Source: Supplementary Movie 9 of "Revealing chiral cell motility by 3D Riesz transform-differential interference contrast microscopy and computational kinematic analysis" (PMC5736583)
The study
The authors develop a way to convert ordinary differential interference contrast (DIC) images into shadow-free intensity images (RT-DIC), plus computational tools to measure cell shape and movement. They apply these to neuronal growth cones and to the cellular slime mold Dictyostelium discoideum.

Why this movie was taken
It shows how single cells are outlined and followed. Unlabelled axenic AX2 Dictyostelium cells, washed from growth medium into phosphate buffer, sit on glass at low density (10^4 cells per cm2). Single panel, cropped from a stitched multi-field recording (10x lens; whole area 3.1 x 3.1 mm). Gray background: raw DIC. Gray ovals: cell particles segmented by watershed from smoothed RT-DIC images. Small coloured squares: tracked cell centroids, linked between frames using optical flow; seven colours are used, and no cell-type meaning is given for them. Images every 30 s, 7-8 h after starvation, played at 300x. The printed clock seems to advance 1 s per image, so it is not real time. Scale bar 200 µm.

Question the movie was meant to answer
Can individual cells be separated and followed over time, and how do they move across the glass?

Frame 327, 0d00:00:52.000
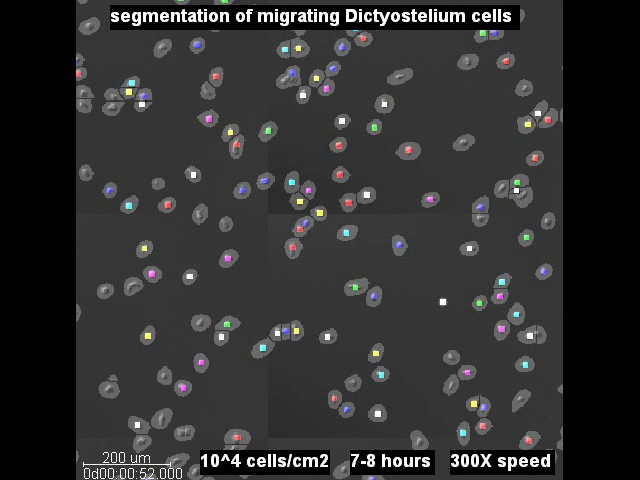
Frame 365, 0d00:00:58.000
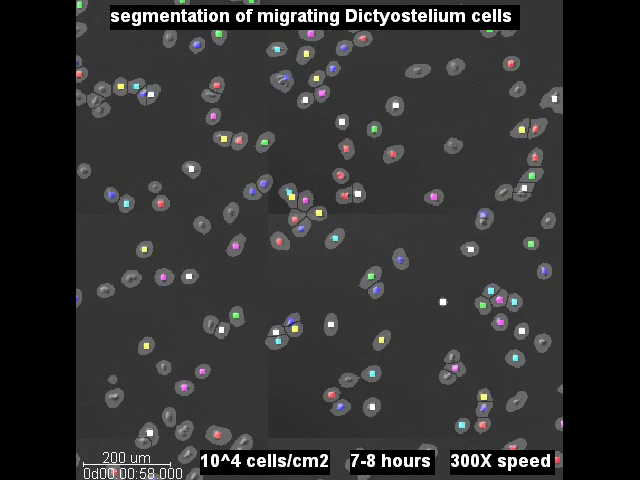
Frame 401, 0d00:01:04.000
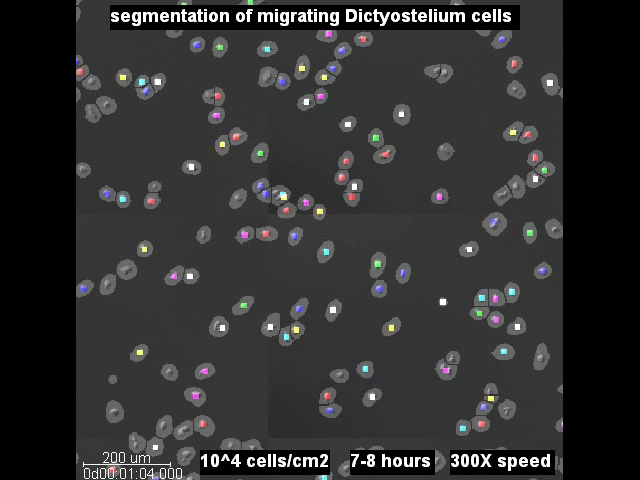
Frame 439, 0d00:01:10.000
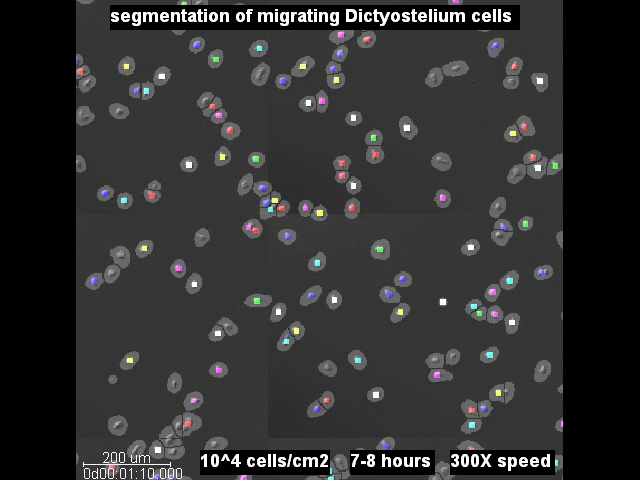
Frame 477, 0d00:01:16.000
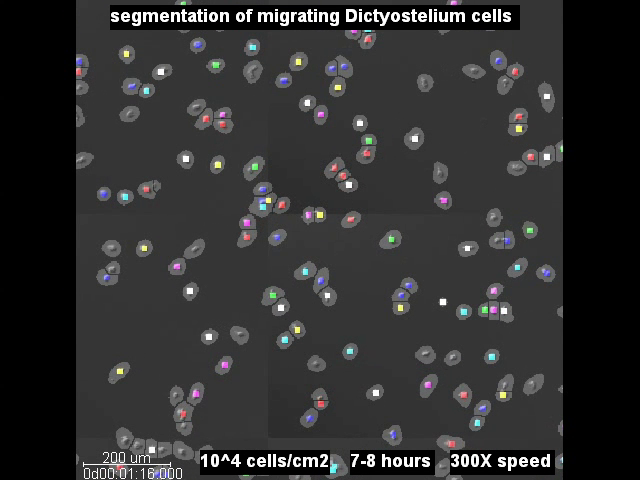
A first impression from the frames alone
A short head-to-tail file that does advance: two neighbouring amoebae, with a third trailing, move the same way past a resting cell. The notes say no group advances together, but this one seems to. From about 0:54 to 1:16 (about 11 min if each clock second is one image), two marked amoebae stay roughly 25-40 µm apart while both travel up and toward the right edge. By rough reading of the close-ups, each covers about 90-100 µm at near 9-10 µm/min. A third, unmarked cell follows from below into the positions they vacate. The cell at the upper end of the file shifts only about 15 µm, so drift is excluded. The two leaders were already neighbours near 0:23 and are still adjacent near 1:22, far longer than the typical contact of a few minutes. Shared heading, constant spacing and a follower are what a minimal cAMP-guided file would show (established knowledge for denser cultures). Chance alignment of two persistent walkers, contact following, or an unseen marker swap near 0:52 are alternatives.

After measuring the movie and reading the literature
Two amoebae travel together briefly, perhaps by chance
Two neighbouring slime-mold cells crawled the same way for up to 11 minutes, but randomly scattered tracks give two such pairs about as readily as the movie does, part of their earlier "companionship" is a tracking-marker jump, and they soon parted.

The first reader saw two marked amoebae, trailed by a third, advance as a file past a resting cell. The cause cannot be tested: there is no cAMP readout, mutant or raw DIC. What can be tested is whether the motion is real and whether it needs an interaction.

The motion is real. Over frames 333-471 (11 min) the green-marked cell moves 114 um and the white-marked cell 97 um, both up and right, while the resting cell moves 12 um.

The rest is weaker than described. The claim of earlier companionship fails: between frames 245 and 251 the white marker jumps about 40 um onto another cell, and the first cell reappears unmarked. Spacing opens from 16 to 42 um. The third cell heads about 40 degrees away from white and stays by the resting cell. White and the third cell share an outline in frames 333-359, so identity is certain only from frame 365.

Does it need an interaction? Of 81 close encounters between marked cells, 2 meet the description over 9.5 min. Scattered and rotated copies of the same tracks predict 1.08 (P of two or more = 0.30); shorter and longer criteria give P=0.47 and 0.18. Against this, the run is long for chance (P=0.036, chosen after the fact), and a speed-matched random partner stays this close in only 2.9% of draws. Pooled over all windows, neighbours 25-45 um apart are slightly aligned (P=0.016), though not when each pair counts once. So contact following keeps about 30%.

A shared cue is less likely but not excluded. Cells 60-100 um apart do share headings weakly across the crop (P=0.002). That signal lies in the middle strip and is absent in the right strip, where the file is. The full-field movie does not show it, though its headings are cruder. My earlier statement that there was no longer-range alignment was too wide and is withdrawn.

The full-field movie, which is the same recording, also shows the end: white turns away near images 84-88, while green lingers and later loops alone.

The paper compares cells in contact with free cells but reports no files or pair headings in the text, Fig. 6, Supplementary Fig. 7 or tables that I looked at. Single-file following at low density is already described in a non-chemotactic Dictyostelium mutant (PMC7213982). My reading: probably an ordinary pairing (about 55%), made to look longer by a marker jump.

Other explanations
1. Brief contact following (about 30%). FOR: the cells start abutting; the pooled 25-45 um alignment and long run above; moving pairs 12-25 um apart, without this pair, have cos 0.26 (0.02-0.47; 39 pairs). AGAINST: in the rotation null 12-25 um gives 0.136, P=0.056; one-value-per-pair is null at 25-45 um; spacing of 24-42 um mostly exceeds the 24 um contact distance of PMC7213982; no leader-follower lag (cos 0.73-0.82 at all lags); merged outlines can fake alignment. Needs hand tracking in raw DIC and a tgrB1-null strain: not possible here.

2. cAMP or another shared local cue (about 10%). FOR: over the whole crop, cells 60-100 um apart share 10-min headings weakly (cos 0.155, P=0.002), in both halves of the movie. AGAINST: this sits in the middle strip (0.27) and is absent in the right strip that holds the file (0.016, P=0.40) and in the left (0.019). Movie 10 gives 0.01 +- 0.03 for the same crop and -0.03 +- 0.01 outside (cruder headings, mixed fragments). No population order: 0.12 against 0.10 random. The third cell heads elsewhere. Needs a cAMP reporter: not possible here.

3. Marker swap making the 11-min run (about 5%). One swap is proven at 245-251 and one is possible at 333-359; neither explains frames 365-471.

4. Drift: excluded.

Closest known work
PMC7213982 (opened), the nearest. Same: low-density Dictyostelium moving in single file after collision; contact (<24 um) >300 s in half of collisions, about 60% of those tail-following; reduced in tgrB1 nulls. Differs: non-chemotactic KI mutant, many pairs. Left as new here: only one looser AX2 pair on glass, not beyond chance by count.

PMC3642071 (opened): relay makes streams and weakly correlated precursors in an imposed cAMP gradient; none is imposed here.

PMC3207821 (opened by keyword): no match for contact, collision or neighbour.

PMC5445419 (search abstract only): streams and adenylyl cyclase at the cell rear.

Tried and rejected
1) Movie 10 heading correlation of 0.30-0.42 at 15-35 um was not accepted: with larger marks in well-separated colours it becomes -0.003 to -0.20. I read it as colour bleed or split tails, but bins hold only 16-69 pairs, and one bin went the other way (complementary, 7-8 h, 35-50 um: 0.38 +- 0.18, n=14). Validation (n=471, median cos 0.99) was for the a check version only. A check also leaves 0.02-0.10 at 35-50 um.
2) My first draft said headings were uncorrelated beyond 50 um. The main movie contradicts this at 60-100 um, so that claim is withdrawn and limited to the right strip.
3) Window counts (30 against 11) overstate the effect, as one pair fills many windows.
4) Scrambles lack cell exclusion and use marked, moving tracks that may contain hops; they give more encounters (95) than the movie (81), corrected in a check.
5) Checks returned no output.

